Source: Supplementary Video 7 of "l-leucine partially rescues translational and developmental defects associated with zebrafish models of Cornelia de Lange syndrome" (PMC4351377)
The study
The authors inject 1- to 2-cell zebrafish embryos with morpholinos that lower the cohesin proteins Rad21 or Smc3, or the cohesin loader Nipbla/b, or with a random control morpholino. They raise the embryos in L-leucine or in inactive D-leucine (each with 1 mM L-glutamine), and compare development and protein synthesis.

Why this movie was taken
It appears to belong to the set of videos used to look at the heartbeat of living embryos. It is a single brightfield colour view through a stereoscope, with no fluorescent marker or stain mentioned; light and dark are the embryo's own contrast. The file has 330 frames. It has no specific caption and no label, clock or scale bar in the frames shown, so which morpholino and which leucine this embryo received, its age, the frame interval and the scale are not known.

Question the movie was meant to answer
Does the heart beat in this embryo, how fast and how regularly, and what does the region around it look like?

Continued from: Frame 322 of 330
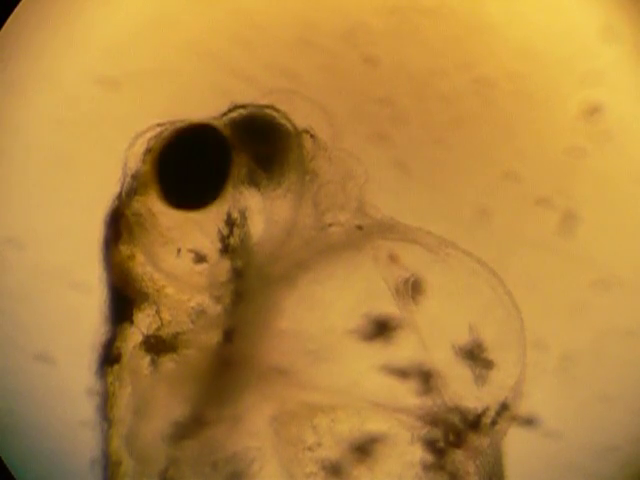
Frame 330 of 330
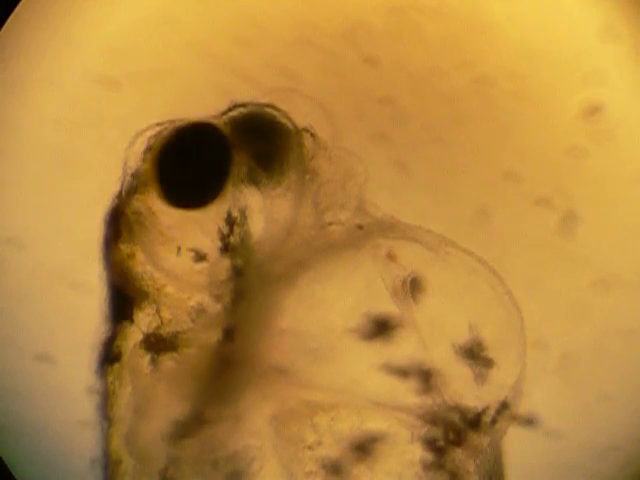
The heart tube finishes relaxing and lengthening, and the recording ends before another contraction. The reddish spot moves throatward and becomes smaller until about frame 325 to 328, while the upper part draws out into a clearer pair of slanted edges, and by 330 the spot has begun its slow creep back toward the yolk. The last shortening was at about 315, so 15 frame steps have passed and the next beat is not yet due.

So this heart does beat, with 15 contractions 18 to 24 frame steps apart, mean about 22, and no missed beat. Its true rate needs the frame interval; at 30 frames per second in real time it would be about 80 per minute. It is probably a stretched, poorly looped tube in a badly oedematous sac. Its lower strand shows a faint narrowing just ahead of the upper part's shortening, and there is no visible net blood flow. Other work found that loss of both Nipbl proteins leaves most zebrafish hearts unlooped (PMC3201913), but whether cohesin loss caused this, or leucine altered it, cannot be read from this embryo alone.

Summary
A zebrafish heart normally loops into an atrium and ventricle, and waves of contraction from its venous end push blood toward the gills. In this embryo, a thin strand, probably a stretched, poorly looped heart tube, spans a badly swollen pericardial sac from throat to yolk. It beats throughout the recording: its upper part shortens into creased folds and then draws out into long, slanted edges, while a reddish spot, perhaps trapped blood, rocks with it. The tube is shortest near frames 8, 28, 47, 68, 91, 115, 139, 161, 185, 207, 230, 252, 275, 293 and 315. Each shortening takes three or four frame steps. A quick partial release, a short pause and a second, larger lengthening follow, so the tube is longest about 10 to 12 steps after it was shortest, and a slow yolkward creep leads into the next beat. Cardiomyocytes probably shorten the tube and its attachments stretch it again. The lower strand narrows faintly just before each shortening. The sac stayed swollen throughout, with no visible net blood flow. Light and focus were changed at about frames 215–223 and 291–297, which alters how crisp the wall looks but not the beat. Frame numbers are the only timing, because no clock is shown.

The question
The movie answers most of this. The heart beats: 15 contractions, 18 to 24 frame steps apart (mean 21.9, standard deviation 1.8), with no missed beat, while the eye and melanophores only drift slowly. That is fairly regular; the one short gap, 18 steps before frame 293, could be an early beat or a few frames lost while the light was changed. The actual rate is unknown. At 30 frames per second in real time it would be about 82 beats per minute, against 137 at two days and 171 at three days in normal embryos (PMC13262856). In Video 8 of the same study, a larva without oedema has a heartbeat of about 11 frames, so this heart is about half as fast if both were recorded alike. Video 5 shows an oedematous embryo at about 11 frames, so a swollen sac does not by itself go with the slow rate. The surroundings are clear: severe pericardial oedema around a thin, stretched tube. Its cause, and any effect of morpholino or leucine, cannot be read here.

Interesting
First, the lower, probably venous, strand changes before the upper part is shortest. It becomes narrower and darker, most strongly about two frame steps ahead, and has largely recovered when the upper part is fully short. This suits a weak contraction wave running from yolk to throat, the normal direction; a passive tug is possible, but should be strongest when the tube is shortest. I am fairly sure of the timing, unsure of the cause. Calcium imaging with a cardiac reporter, plus atrial and ventricular myosin staining, would test it.

Second, the rate is close to half that of Videos 5 and 8, which could mean a slow pacemaker or conduction of every second atrial beat. The strand shows one event per beat, which argues against the second, but only if the strand is the atrium. I have low confidence in either. High-speed imaging of both ends at a known frame rate would decide.

Third, the reddish spot rocks by about an eighth of the eye's width without advancing. It may be pooled erythrocytes in a tube with a blocked outlet or leaky valves, or tinted wall tissue. I am sure of the rocking but unsure what the spot is. Labelled erythrocytes and an injected vascular tracer would distinguish these.

